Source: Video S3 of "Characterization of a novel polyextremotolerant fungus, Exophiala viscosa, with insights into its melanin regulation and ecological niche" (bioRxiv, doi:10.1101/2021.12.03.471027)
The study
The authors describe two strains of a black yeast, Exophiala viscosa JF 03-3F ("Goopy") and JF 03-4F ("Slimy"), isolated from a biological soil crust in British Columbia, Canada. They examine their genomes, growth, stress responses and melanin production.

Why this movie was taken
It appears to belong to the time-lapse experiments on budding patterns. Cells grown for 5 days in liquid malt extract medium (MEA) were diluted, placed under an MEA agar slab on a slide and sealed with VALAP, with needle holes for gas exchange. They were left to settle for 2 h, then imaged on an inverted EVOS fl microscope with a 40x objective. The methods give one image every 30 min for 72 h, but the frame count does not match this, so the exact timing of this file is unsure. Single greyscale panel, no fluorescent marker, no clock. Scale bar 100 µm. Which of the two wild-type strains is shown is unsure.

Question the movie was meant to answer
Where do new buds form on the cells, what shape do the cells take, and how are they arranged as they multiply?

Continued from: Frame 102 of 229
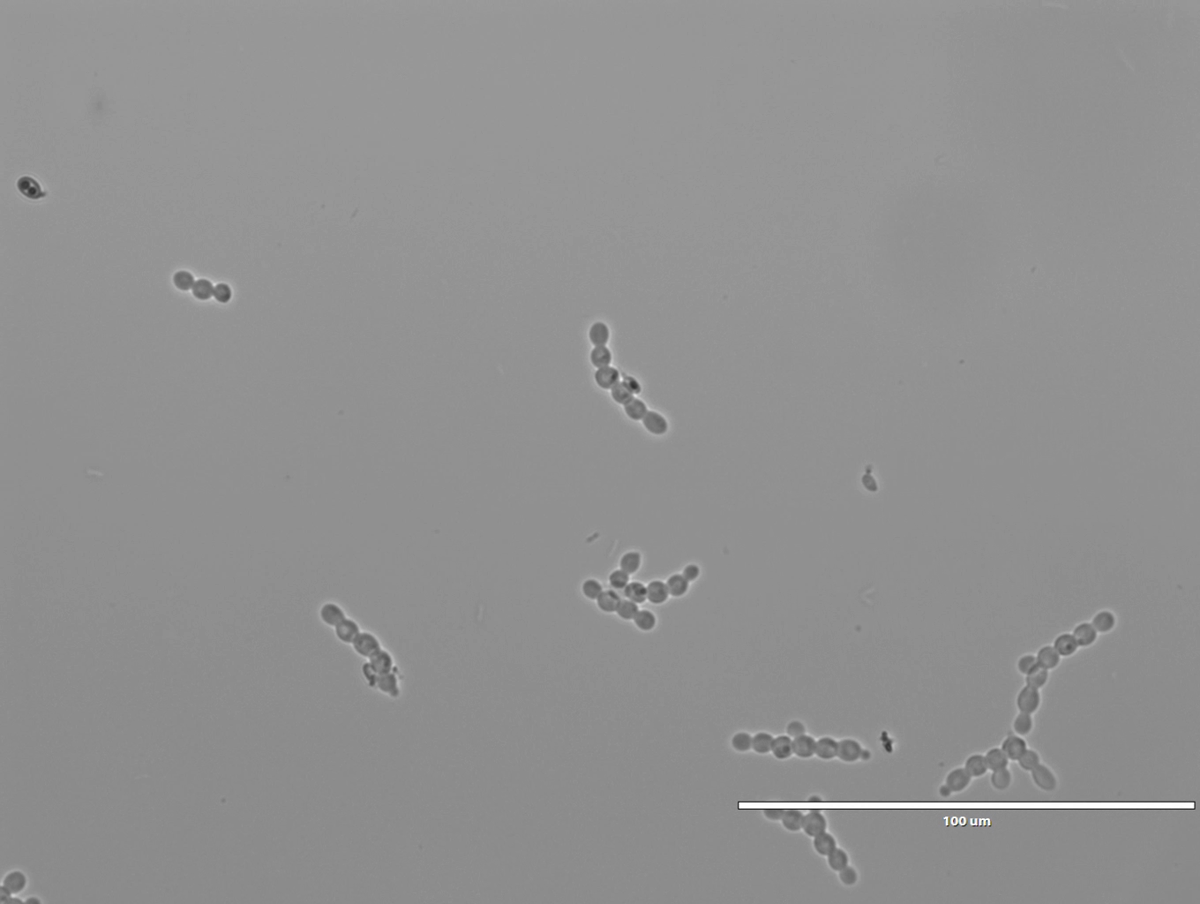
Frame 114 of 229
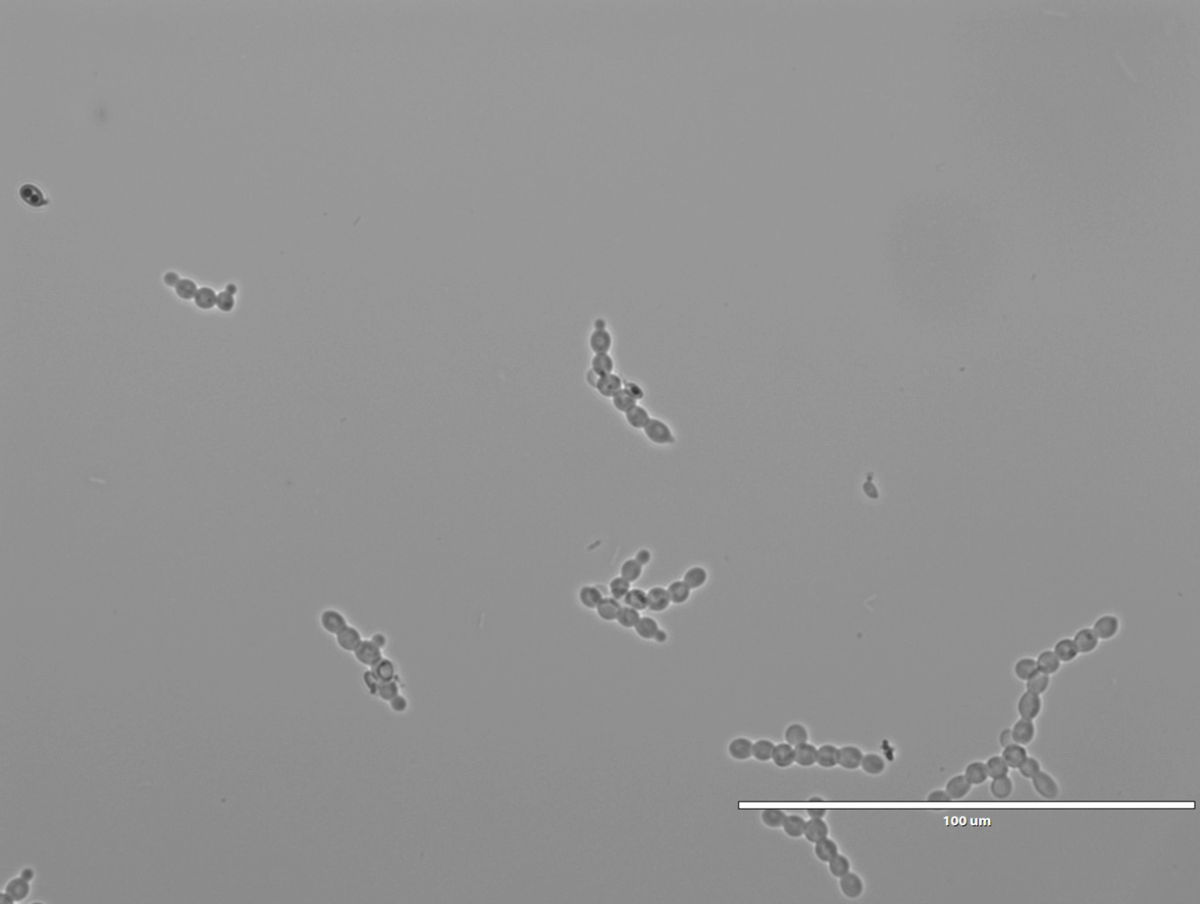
Side budding spreads to more chains while the ends keep extending, so the chains are becoming branched clusters. In the irregular group an inner cell tapers on its flank and then puts out a small bud there, about midway between its two neighbours, and a pale cell appears beside a junction in the chain by the upper dark body. Another pale cell emerges early where the rightmost and neighbouring chains touch; its parent is unclear. Their paleness probably means they lie out of focus, so some buds may leave the colony plane. The straight chain's flank bud swells nearly to full size, showing that a side site supports a complete daughter.

Both ends of the lone row now bud, one of them well off axis, so a mother's second site again departs from the straight line. The trio's upper cell buds first, then its lower arm. By the upper dark body, one end cell has budded while the other has only sharpened, so their earlier near-synchrony is loosening, perhaps from ordinary variation in cycle length. The isolated dark bodies remain inactive, and no hyphae form.

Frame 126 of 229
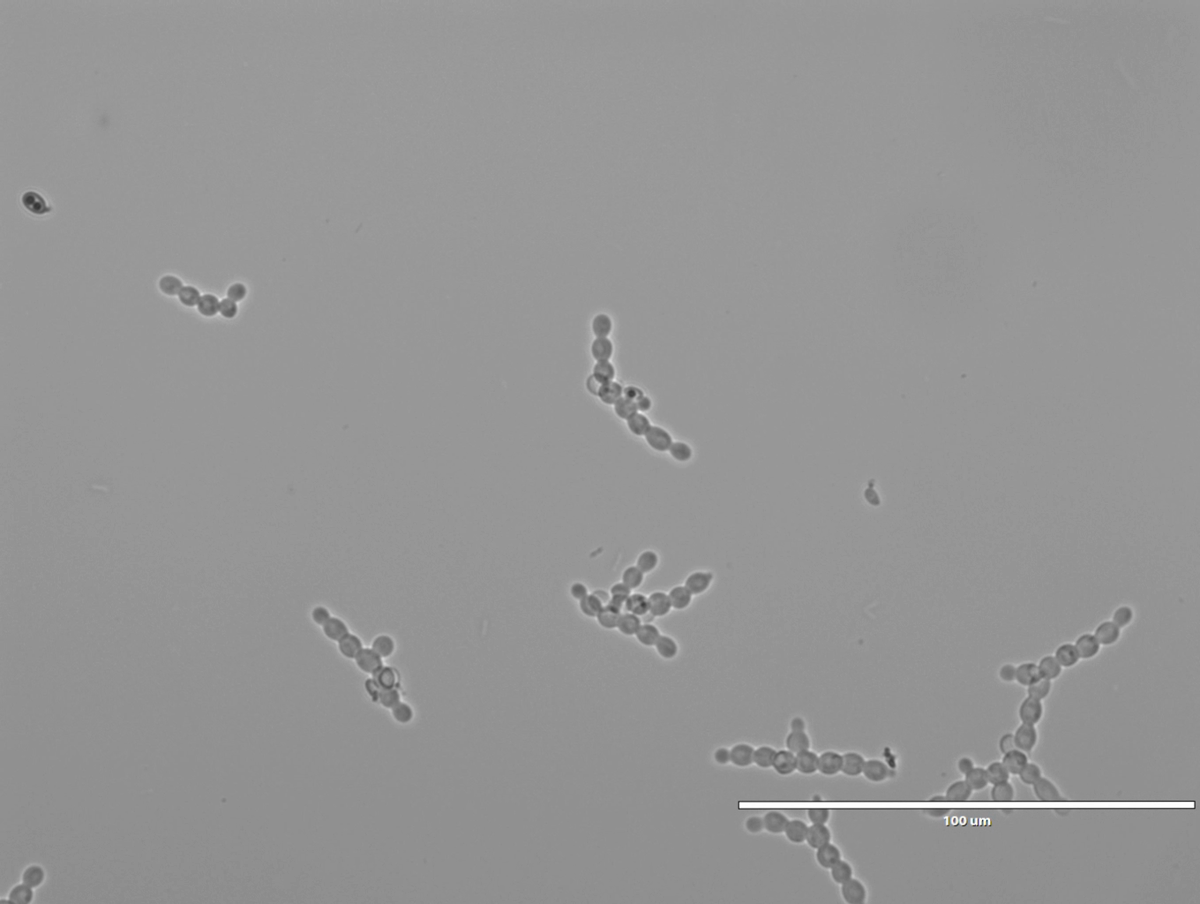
Side daughters now act as new growth axes: the straight chain's full-sized flank daughter becomes pointed early in the interval and then buds at its free pole, so a branch extends by the same distal budding as the main chain. The cell at that chain's free outer end sharpens and buds over nearly the same frames. Polarity probably settles again at the pole farthest from the birth site, whatever the daughter's orientation in the chain.

An inner cell of the neighbouring chain also puts out a pointed flank bud that soon rounds up. The rightmost chain buds at its far end and at its side-facing end cell together, so tip and branch are dividing in parallel. The irregular group, trio and scale-bar group bud terminally early, while another trio arm only sharpens late.

By the upper dark body, the lagging end cell buds early and its daughter swells to an oval. A small cell also appears against the dark body; its parent is unclear, so the dark body itself may be budding. The lone row fills out to five cells without visibly rebudding.

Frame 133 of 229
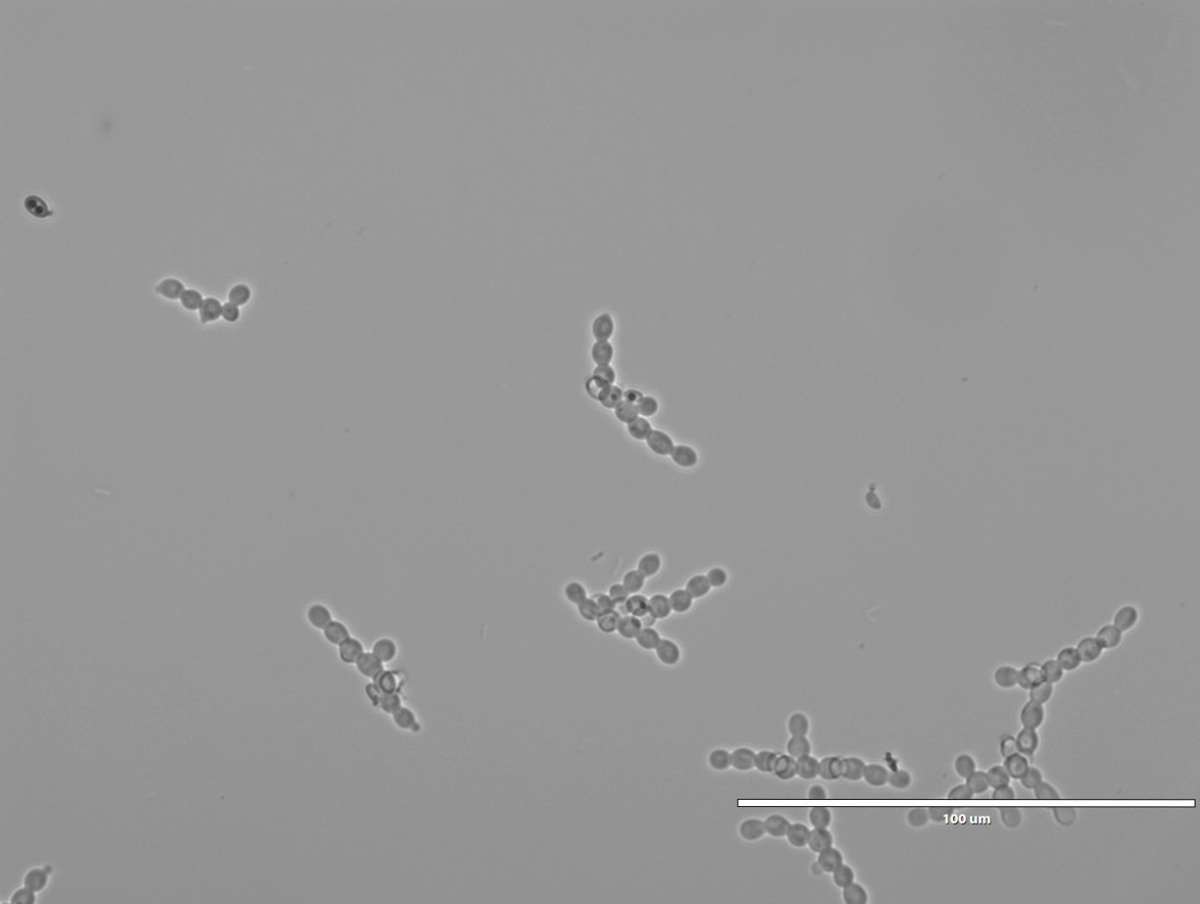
Most of the buds already formed are now in their filling-out phase, while inner cells open more side sites. Both ends of the straight chain, its side branch and both free ends of the rightmost chain carry daughters swelling to nearly full size. The trio's sharpened arm has formed its bud by the first new image and enlarges it by the next, again showing that a point is followed by a bud and then by swelling.

Side budding reaches the lone row: by the end, a middle cell puts out a pointed outgrowth from its flank as one end cell tapers. A pale flank bud also appears in the scale-bar group. Rounded outlines overlap the straight chain's inner junctions, probably side buds above or below the chain. The irregular group's lower end buds late, and the upper cell by the dark body only sharpens.

The small cell against that dark body grows from roughly 2.5 to 4 µm, confirming a living daughter, though its parent is still uncertain. The isolated dark bodies remain inactive, and no hyphae form.

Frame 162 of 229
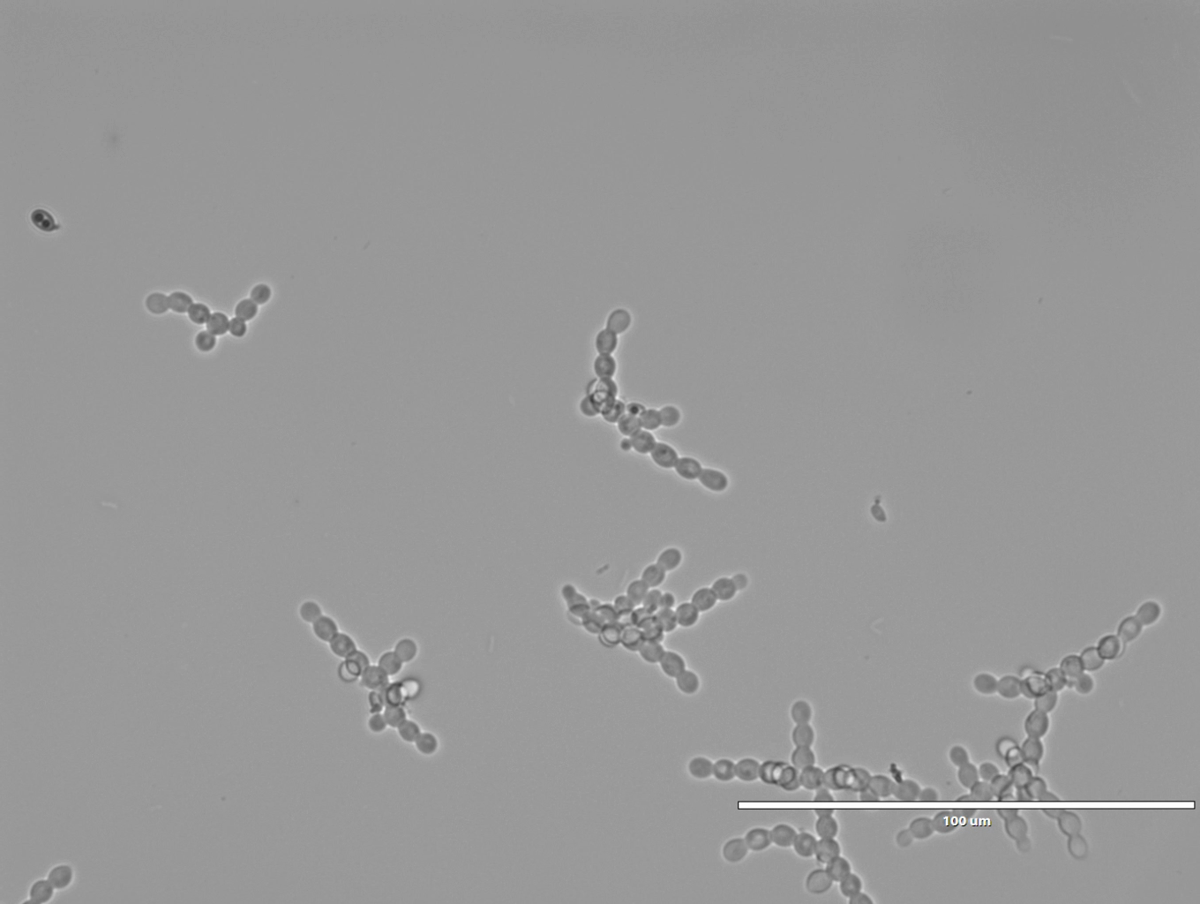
Branching is becoming a repeating programme, in which young end cells rebud promptly while the cells that have just budded appear to skip a round. The lone row shows this best. Its two end daughters and middle cell each bud, while the two cells between them do not, so five cells become eight. Its earlier sizes of two, three and five fit such a delay in mothers, and the budding middle cell again argues that occupied poles do not block budding. A longer mother cycle is probable, but its cause is unknown.

The trio's upper and lower arms bud almost together early, and their daughters fill out; its right and left ends follow late, while small cells crowd its centre. Side daughters extend too: the irregular group's flank daughter and the cell against the upper dark body both bud outward, so that cell is fully proliferative. New flank buds appear in that chain and the rightmost one. Out-of-focus cells suggest three-dimensional growth. Daughters stay round to oval, without hyphae, and the isolated dark bodies remain inactive.

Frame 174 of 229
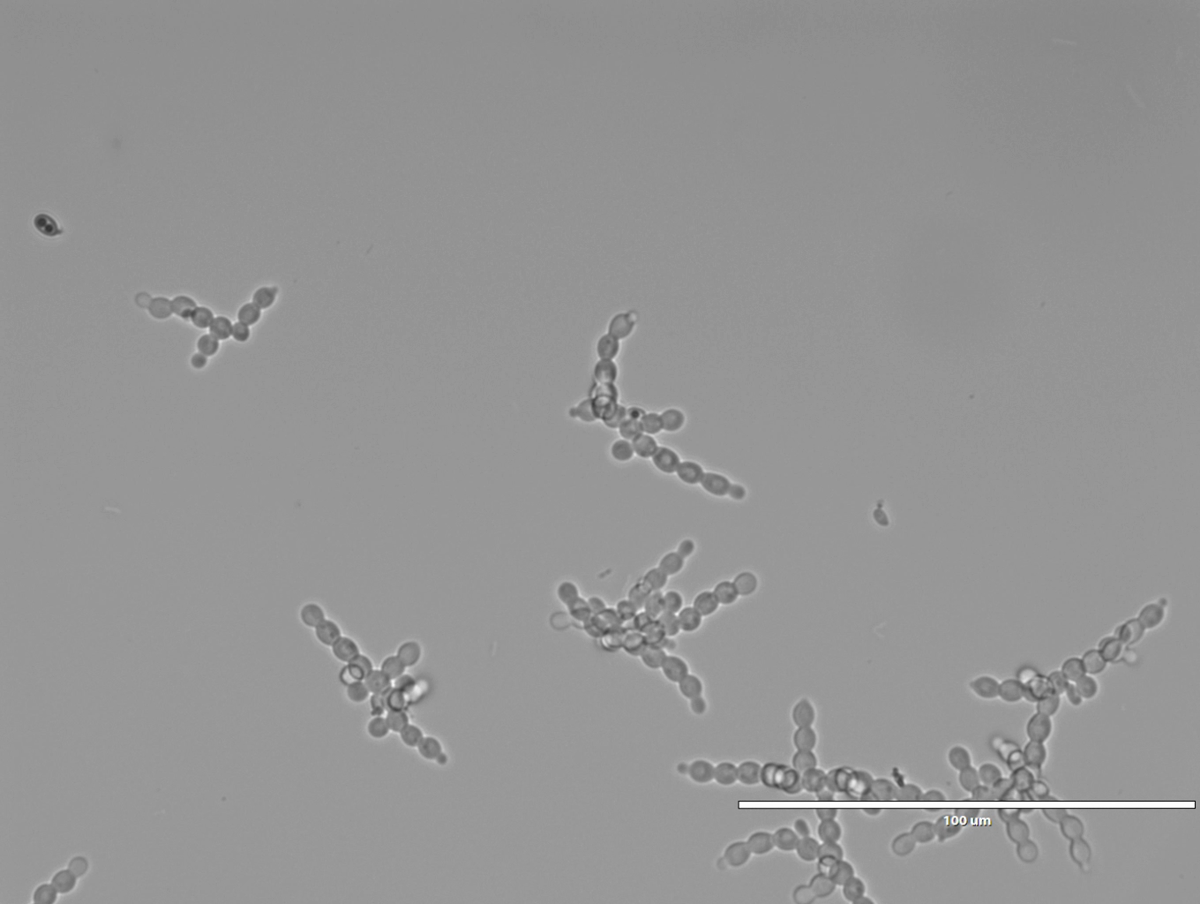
Young end cells and side daughters are rebudding promptly, while many inner cells show no new bud, so the delayed-mother pattern holds. In the lone row, the left-end cell and flank daughter bud early and the right-end cell sharpens later. A dark patch also appears beside one of the two inner cells that had skipped; if it is a flank bud, that cell has re-entered the cycle after a delay, though its parent is unclear.

In the chain by the upper dark body, a flank bud swells from about 2.5 to nearly 5 µm, while the lower end sharpens before budding. The trio's upper and lower arms follow the same order. Pale flank buds in the rightmost chain suggest growth out of the focal plane.

Unrelated clusters step forward together only because each recorded image is held for six frames; the shared steps are the sampling interval, not synchrony. Counted in images, the lone row's daughters bud about five to six images after they appear, whereas its two oldest cells took about ten to eleven between their first and second buds, so in this lineage a mother's round is nearly twice a daughter's. No hyphae form, and the isolated dark bodies stay inactive.

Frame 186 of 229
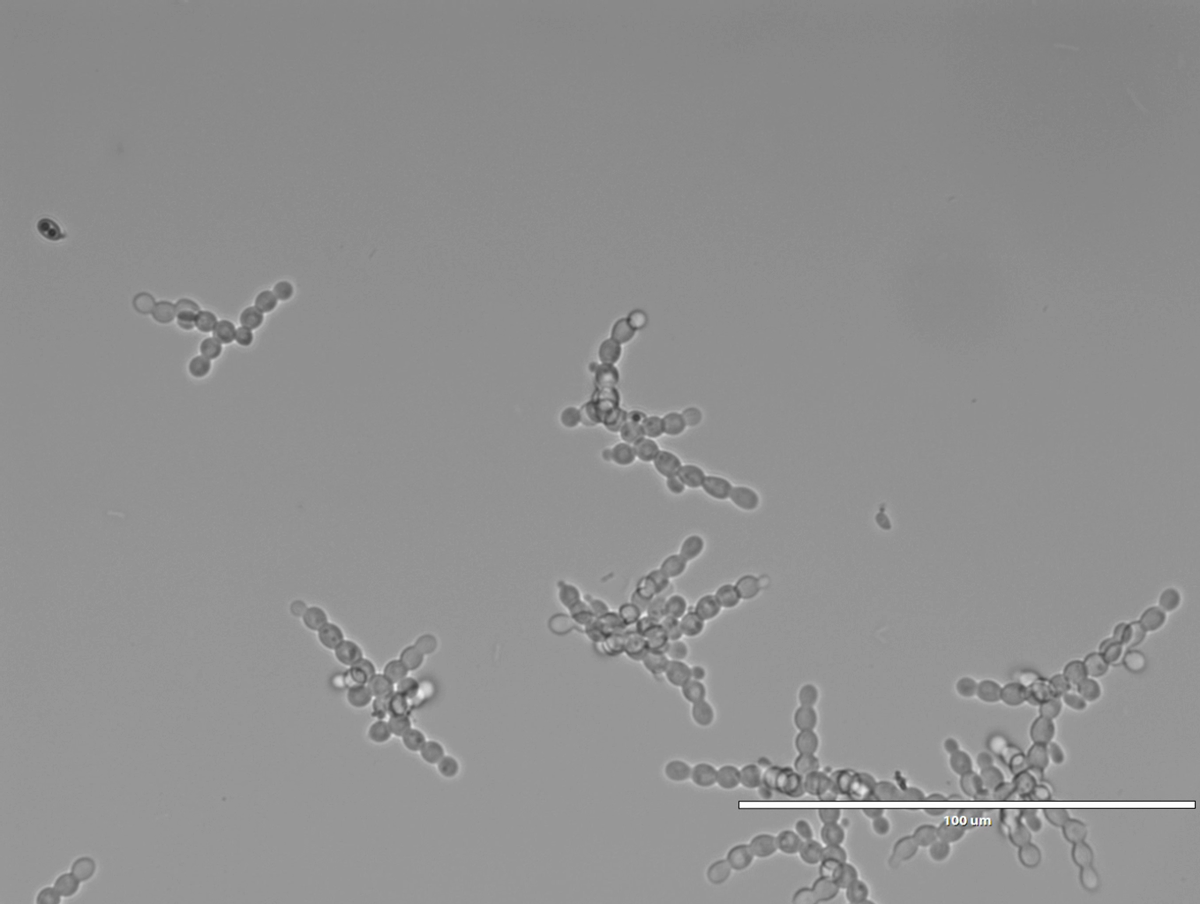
The chains are thickening into branched clusters because cells behind the growing tips re-enter the budding cycle. The trio's lower arm gives the clearest case: as its end daughter swells, the cell two places back, which stayed unbudded while its own daughter began that bud, puts out a flank bud beside their shared neck. This supports a delayed mother cycle followed by polarity being rebuilt near the old division site.

A similar bud forms beside an inner junction in the chain by the upper dark body, though either neighbour could be its parent. In the lone row, the dark patch grows to nearly 4 µm, favouring a flank bud.

End budding continues: the straight chain's pointed branch tip buds first, and the trio's right and left ends follow later. Tips and side sites thus supply daughters in the same period, so the clusters widen as they lengthen. The isolated dark bodies stay inactive, and no hyphae form.

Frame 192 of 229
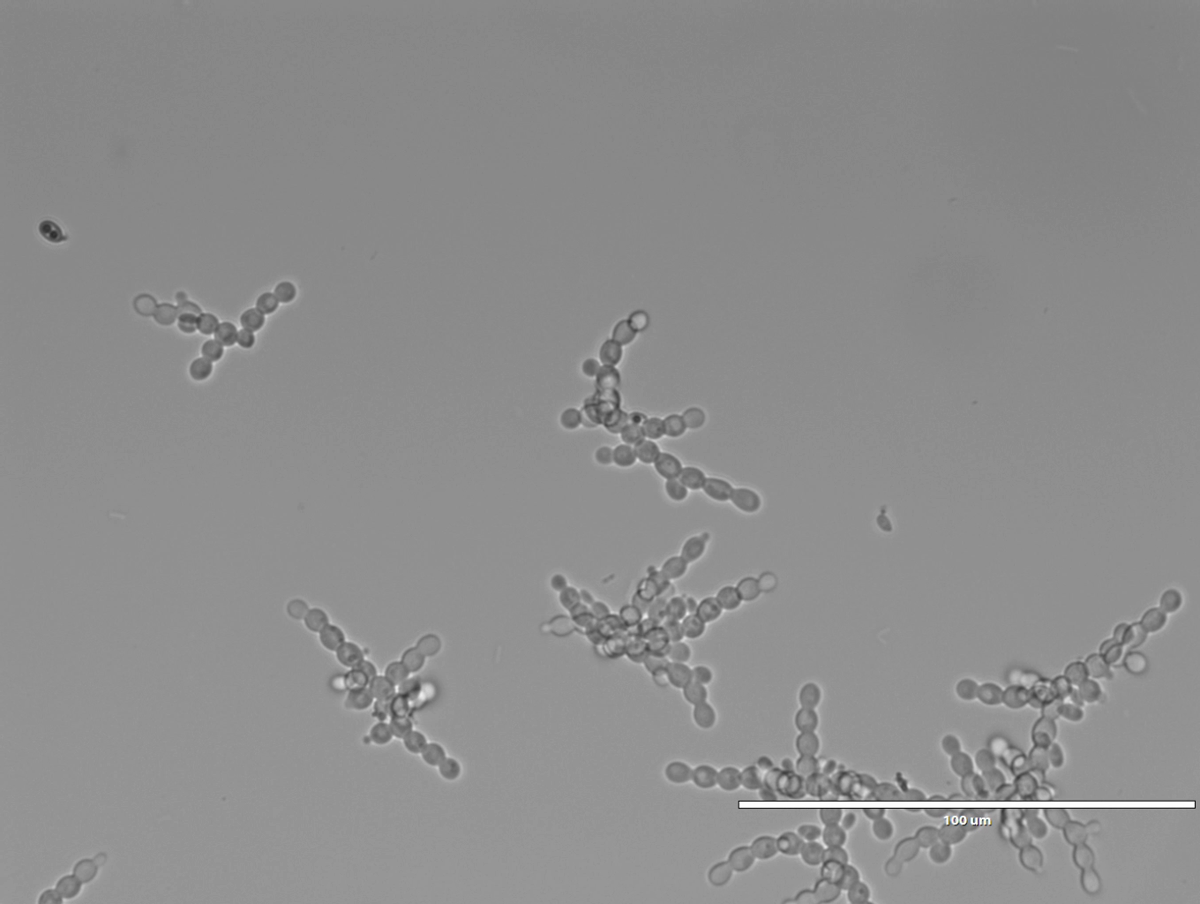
Cells behind the tips keep re-entering the cycle, so branches are filling in, often at sites beside old necks. By the upper dark body, the side bud at the inner junction swells from about 2 to nearly 4 µm, the other flank bud becomes a full oval, and the short side branch's end bud rounds up. The trio's lower-arm flank bud also enlarges, supporting the view that a returning mother can make a complete daughter. New small buds appear beside an inner junction and on a lower side cell in the irregular group. In the lone row, one emerges opposite the earlier flank bud; if both share a parent, that cell has used two side sites, but overlap hides the necks.

The trio alternates phases: its right and left end buds fill out while the upper arm and pale left cell begin new ones, so the arms of one colony are not in step. The isolated dark bodies stay inactive, and no hyphae form.

